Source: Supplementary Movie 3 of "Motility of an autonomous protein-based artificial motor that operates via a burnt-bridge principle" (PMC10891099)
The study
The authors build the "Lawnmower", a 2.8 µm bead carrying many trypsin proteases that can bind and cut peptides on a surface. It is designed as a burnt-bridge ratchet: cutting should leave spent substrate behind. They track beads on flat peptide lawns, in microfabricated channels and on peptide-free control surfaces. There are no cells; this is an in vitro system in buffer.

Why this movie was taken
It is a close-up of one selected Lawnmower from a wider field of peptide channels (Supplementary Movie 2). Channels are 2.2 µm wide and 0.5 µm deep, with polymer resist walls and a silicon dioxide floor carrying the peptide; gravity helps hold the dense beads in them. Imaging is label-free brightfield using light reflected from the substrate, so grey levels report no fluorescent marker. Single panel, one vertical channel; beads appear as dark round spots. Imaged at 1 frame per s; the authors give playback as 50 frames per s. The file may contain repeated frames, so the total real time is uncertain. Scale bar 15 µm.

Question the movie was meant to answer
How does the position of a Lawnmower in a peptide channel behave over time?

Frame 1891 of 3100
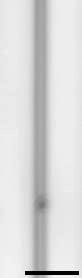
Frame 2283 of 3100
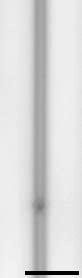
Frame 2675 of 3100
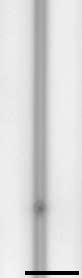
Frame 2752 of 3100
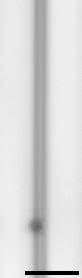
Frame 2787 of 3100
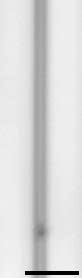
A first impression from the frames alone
The only long arrest happens at the frontier of explored track, and the bead escapes outward into unvisited track. The bead reaches this position by frame 1891. The sheets then show it within about half a micrometre from 1945 to 2653, where its own mobile rate (about 0.1 µm² per frame) would spread it about 12 µm. Its earlier passes over used track produced no comparable hold. A patch rich in intact peptide should capture a multivalent trypsin bead most strongly at the frontier, and cutting should later free it, so a dwell there with outward release is what a burnt bridge could give. This is one event. The bead also crossed fresh track between 1030 and 1450 without such a hold, and a wall defect, slow or inactive enzyme, or nonspecific sticking could give the same record. A loose bead appears at the edge of the view at 2211 but not at 2122 or 2283, so other beads still move during the arrest.

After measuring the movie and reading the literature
Motor bead stalls at track frontier, then resumes
An enzyme-coated bead wandering along a peptide track stopped almost completely for roughly 24 minutes at the edge of the ground it had explored and then moved on, but in the same field about 7 of 12 isolated beads stalled at such an edge and 3 of 12 stalled well inside already-visited ground, so the edge is not a rule.

The tests that would decide the cause are missing: inactive trypsin, pre-cleaved track, and enzyme beads in bare channels. What follows is position data only.

The hold is real. The Movie 3 bead wanders along its channel with a downward trend, is pinned from frame 1951 to 2671 with an axial spread of about 0.06 µm, then moves with its earlier step size. Neither a repeated segment nor drift explains it. From its mobility the movie probably runs at about 2 s per frame, making the hold about 24 minutes. The bead first touched the site about 50 frames earlier, backed off two micrometres and was caught on returning. Side-to-side wobble outlasted axial motion and faded over about 100 frames, as gradual gain of contacts would give; nothing loosened before release.

The frontier position is real within the recorded history. Movie 2 shows this bead and many others. Its peptide channels contain many arrests; Movie 5 has none in 22 track segments with the same detector. That control differs in both surface and bead (unmodified beads), so it cannot show that peptide is the cause.

Does arrest belong to the frontier? Seven of twelve isolated first arrests lie at or beyond the explored edge, but three lie 6-13 µm inside. Against a pooled null the excess looks significant (p = 0.0075); against each bead's own history it is 6 of 11 with 3.55 expected, p about 0.1, and it disappears at a 2 µm threshold. Exclusions and thresholds were chosen afterwards.

Is release outward? In three of five edge arrests with a seen release, yes; one was neutral and one, V45, went inward. The outward direction is also the flow direction, and the Movie 3 departure could occur by diffusion.

Does use release the grip? Two beads inform, and disagree. Movie 4's bead came back across its old site and showed no comparable hold in the 130 frames left. V45 was held again within about 0.15 µm of its first site, which suits a fixed sticky spot. Movie 3's bead never re-crossed.

The paper already labels the immotile periods in Fig. 2C, describes Movies 3 and 4 as examples, and discusses product trapping and slow cutting of a many-bond footprint. In what I read it does not relate channel arrest onset or escape direction to visited ground.

Verdict: observation confirmed for one bead; the burnt-bridge reading undecided; the 'frontier only' form fails in the same experiment.

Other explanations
1. Burnt-bridge hold: intact peptide captures the bead at the frontier and cutting frees it outward. About 20%. For: 7 of 12 edge arrests against 22% of pooled mobile samples within 0.5 µm (p = 0.0075; at 1 µm 7 of 12, p = 0.041; at 2 µm 9 of 12, p = 0.045). Movie 4: held at 26.45 µm from about frame 800 to 5530, left outward, re-crossed near 5790 without a comparable hold. Against: with each bead's own history as null, 6 of 11 against 3.55 expected, p = 0.096; at 2 µm p = 0.34 (one event without a null counted as failure or success by the same flawed comparison, so approximate). Three interior arrests; V45 released inward and re-held at its old site; no loosening before release; Movie 3 fresh track crossed freely at frames 1030-1450. The Movie 4 arrest itself was 1.6 µm behind its overshoot.
2. Local defect, debris, uneven lawn or nonspecific sticking of enzyme beads. About 20%. For: V45 held twice at one coordinate; Movie 5 does not exclude it. Against: gradual tightening and the flat-lawn control in the text. No other bead visited the Movie 3 site, so it is untested there.
3. Product trapping on visited ground, which the authors discuss. About 5% here, since the site had been touched only briefly; it could fit the interior arrests.
4. Artefact of movie or tracking. Below 1%.

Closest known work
Nearest: PMC10891099 (source, opened): same holds, same two candidate mechanisms, and an edge analysis of step size. What is left as new is only the position of arrest onset, and release direction, relative to visited channel; here that test is inconclusive. PMC10214370 (influenza on receptor gradients, passages opened): mobile and immobile particles on a cleavable multivalent surface, no directional bias found; no frontier-dwell analysis in passages read. PMC9228586 (polyvalent ratchet model, passages opened): stalling at too slow or too fast burning; model only. PMC11823613 and PMC11273449 (DNA motors, abstracts only): designed activation or stalling. The DNA-motor entrapment work was seen only as cited in the source; the original was not opened.

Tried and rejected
Frozen frames and stage drift: rejected. The first own-history simulation (p = 0.025) was wrong because one event had no null; redone without it (p = 0.096). The same flaw affects the 2 µm figure (p = 0.34), which was not redone. Of 16 automatic events, V588 (3, beside a stuck object or cluster) was dropped. A check also dropped V149, a marginal short interior event, and kept V1083, a cluster; checks used V149 instead of V1083. Thresholds and exclusions were chosen after seeing the data. Tracks fragment in crowded channels; H346 and H236 have crowded histories; the V753 hold lasts only about 140 frames; V478 counts as edge by 0.02 µm in a check. V45 was outside the 12 because its history before the first hold was too short, and it lies near the image edge. Not possible now: a flow-controlled test of release direction (5 releases) and enzyme or pre-cleavage controls.

